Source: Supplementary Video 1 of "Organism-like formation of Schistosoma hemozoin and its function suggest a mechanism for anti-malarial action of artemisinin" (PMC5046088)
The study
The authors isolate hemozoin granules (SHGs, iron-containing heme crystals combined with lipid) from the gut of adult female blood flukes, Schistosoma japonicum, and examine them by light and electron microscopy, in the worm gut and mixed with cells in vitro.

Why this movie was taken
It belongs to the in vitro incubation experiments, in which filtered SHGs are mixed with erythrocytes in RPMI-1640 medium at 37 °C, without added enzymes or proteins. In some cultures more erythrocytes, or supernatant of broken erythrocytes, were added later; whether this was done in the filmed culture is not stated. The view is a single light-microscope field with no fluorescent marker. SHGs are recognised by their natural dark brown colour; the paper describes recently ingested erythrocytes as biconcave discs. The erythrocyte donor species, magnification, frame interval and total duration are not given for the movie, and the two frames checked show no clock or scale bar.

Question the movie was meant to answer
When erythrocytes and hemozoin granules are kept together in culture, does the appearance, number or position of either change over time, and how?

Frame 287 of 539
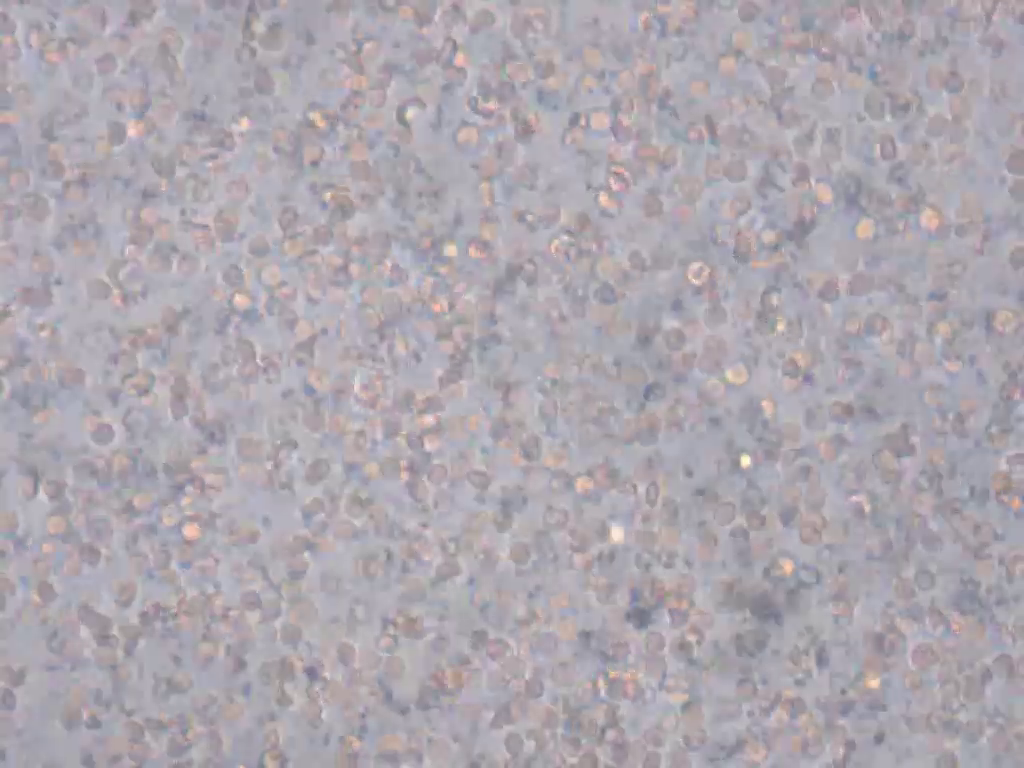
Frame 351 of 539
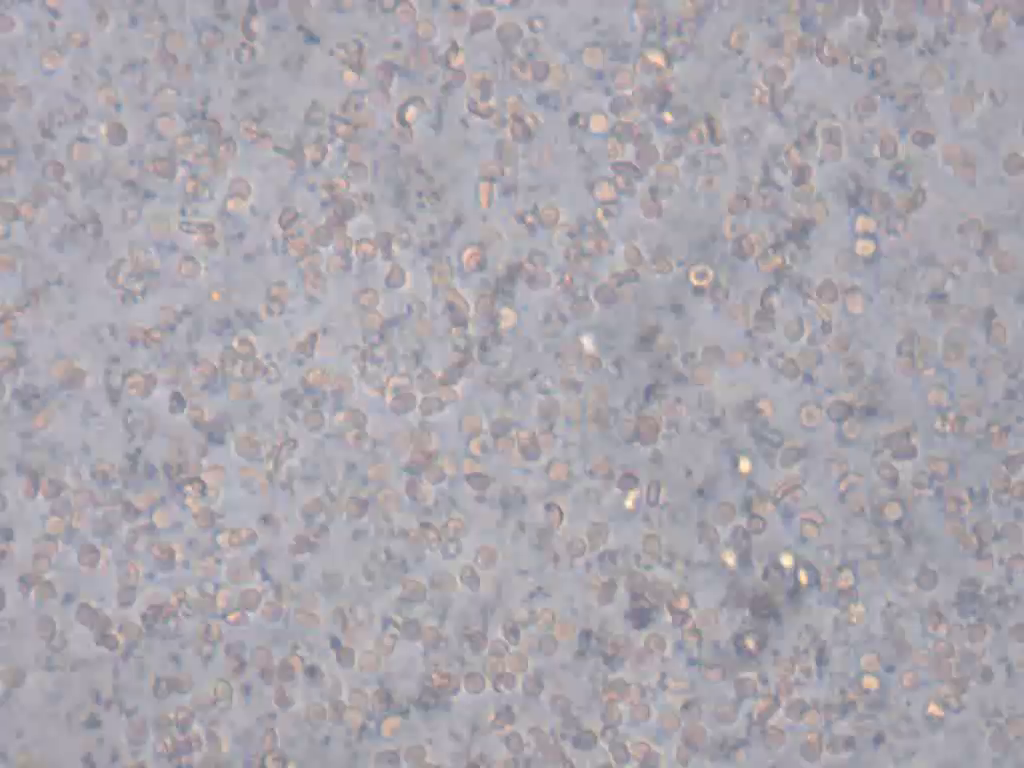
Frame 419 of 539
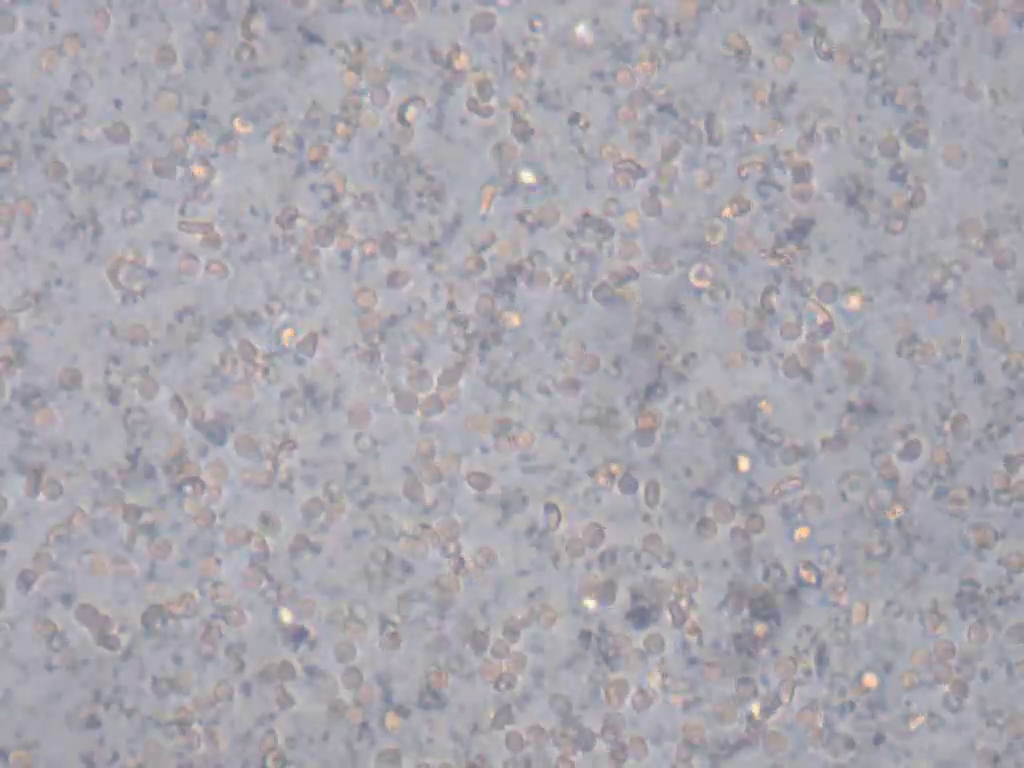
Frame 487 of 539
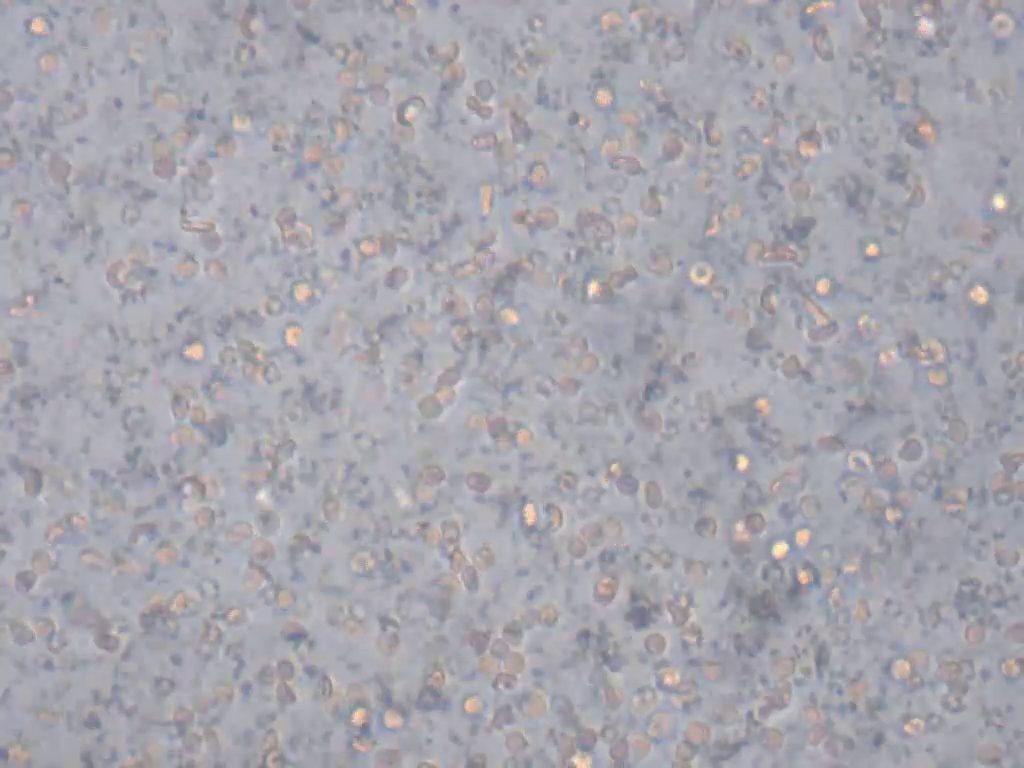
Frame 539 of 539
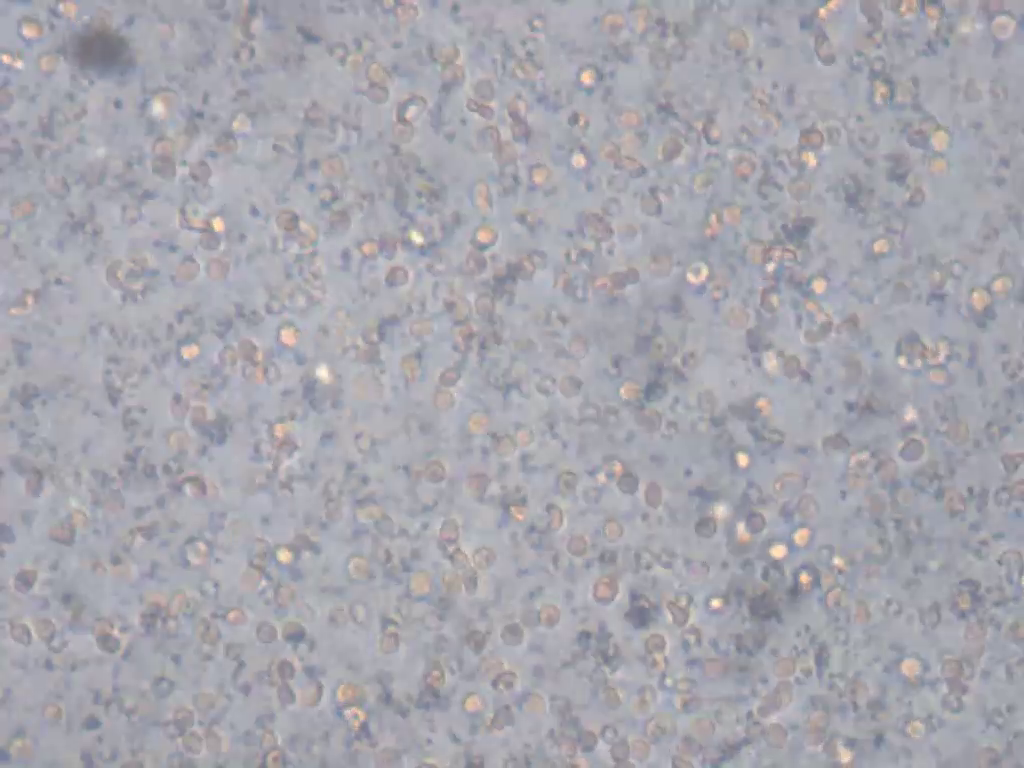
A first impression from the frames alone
Fine and clumped dark material becomes more extensive between the cells. Frames: small dark specks and short clumps occupy the gaps more densely from about frame 350 on than in frames 1 to 31, although the early layer was as open or more open at some points. Uncovering of hidden granules by departing cells is therefore probably not the whole cause. Established knowledge: heme can crystallise onto existing hemozoin and lipid surfaces without an enzyme. Inference: new pigment seeded from released heme is possible. Late-settling granules, re-clumping and erythrocyte debris are equally compatible. The large aggregates do not clearly grow, so any new pigment would have to be in the fine fraction.

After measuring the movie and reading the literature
Dark specks build up early, not late
In one movie, the area of dark material between red cells roughly doubles in the first half while cells are still gathering, then stays about level while the cells fade, so the movie alone does not show that red cells are turned into new pigment.

The movie cannot identify the dark specks: it has no granule-only control, no fixed-focus check and no pigment test. So whether red cells are being turned into new hemozoin here is untested, and what follows concerns one field.

The first reader saw dark material spread between the cells after frame 277, clearest from 350. More dark area is present late than at the start, but the net rise comes earlier. Dark area outside cells goes from 5.5% of the field to 11.3% by frames 225-270 and is 11.1% at the end, while cell cover falls from 25% to 15%. It rises early in 60 of 64 tiles, and afterwards in only 34 of 64. The late impression comes largely from wider gaps. Adding synthetic specks shows that a net gain of up to about 200 could be missed.

The early gain is in clumps, which increase from 34 to 89, not in fine specks. It is more than uncovering: pixels clear early are dark late in 4.7%, against 1.6% in the time-reversed test. Patches that lose more cells gain no more dark material (r = -0.10). I favour settling and clumping followed by exposure, at about 50%, although no granule was tracked.

Several results go against that reading. Area at higher darkness thresholds rises from frames 270-330 to the end, although fixed aggregates also darken by 6-9% and correcting for this removes most of the rise. Individual objects do appear late: 172 of 224 stable late objects darken after frame 252, offset by losses elsewhere. They darken slowly: 81 of 224 take over 84 frames, against 12% of synthetic steps. A cell had been at the spot in 75 of 224, 33.5%, against 26.7% at matched spots. Growth on cell remains is possible, as are slow clumping and ghost outlines.

The paper already reports the increase and cites this video. Fig. 3e and 3f, 36 h plus red cells and 48 h, appear to show the same field. Its controlled support is the bulk assay in Fig. 3q, whereas Fig. 3r shows no rise with erythrocytes alone. By my arithmetic, the maximum stated cell dose (10^6 per mL in 0.5 mL) holds about 0.9 nmol heme if human (1.9 fmol per cell, established knowledge), below the claimed gains of 1.4 and 2.6 nmol unless cells were added repeatedly. In a related seeded system, growth needed pancreatin. What is left as new is only the timing.

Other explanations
1) New pigment seeded by released heme (authors' reading): about 25% as a substantial part. FOR: slow darkening (81 of 224) and weak cell-before excess; late rise at high OD before contrast correction; bulk assay Fig. 3q. AGAINST: no net area gain while cells fade; no tile link to cell loss; high-OD rise largely removed by contrast correction. Cells could lyse early while others arrive, so heme release before visible fading is not excluded.
2) Cell ghosts, rims and debris counted as dark: contributes about 70%, main cause about 15%. FOR: pale cells with dark outlines late; cell-before excess. AGAINST: most of the rise precedes cell fading.
3) Uncovering: contributes to the late impression (80%), but not the sole cause of the early-to-late rise: clear early then dark at 511 is 4.7%, time-reversed 1.6%.
4) Focus, exposure, compression: cannot easily make the early rise (aggregate OD 0.22-0.25 over frames 7-301), though the spatial-frequency balance does drift early (0.165 to 0.135 to 0.162), so a defocus contribution to clump size is not excluded; explains most of the late high-OD rise.

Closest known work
Nearest: PMC5046088 (source, opened): apparently the same field and the same reported increase; what is left is only the timing and the missing late net gain. PMC11881329 (opened, passages): same laboratory restates that granules use attached erythrocytes to form new ones, static LM/TEM. PMC3399802 (opened, passages): lysed blood seeded with IFDO particles or synthetic hemozoin grew hemozoin-like crystals at 37 C, pH 7, but not without pancreatin. PMC2703804 (opened, passages): S. mansoni regurgitant forms hemozoin in vitro, quinoline-sensitive, at lipid droplets. PMC3935856 and PMC3720957 (not opened, abstract openings): phospholipids mediate heme crystallisation.

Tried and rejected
Single-frame masks and spot counts: contaminated by cell rims and compression cycle. New material in the fine fraction: small-speck count does not rise. Uncovering as sole cause: rejected. Dark gain linked to cell loss by tile: none. My own first statement that late objects are not preceded by cells more than chance used an unmatched control; the matched one gives a weak excess and it is withdrawn. My view that slow onset is only window blur is also withdrawn: synthetic steps are faster. Growth of large aggregates: area at OD >0.25 varies 578-1417 px and ends high, but overlying cells and contrast change too; undecided.

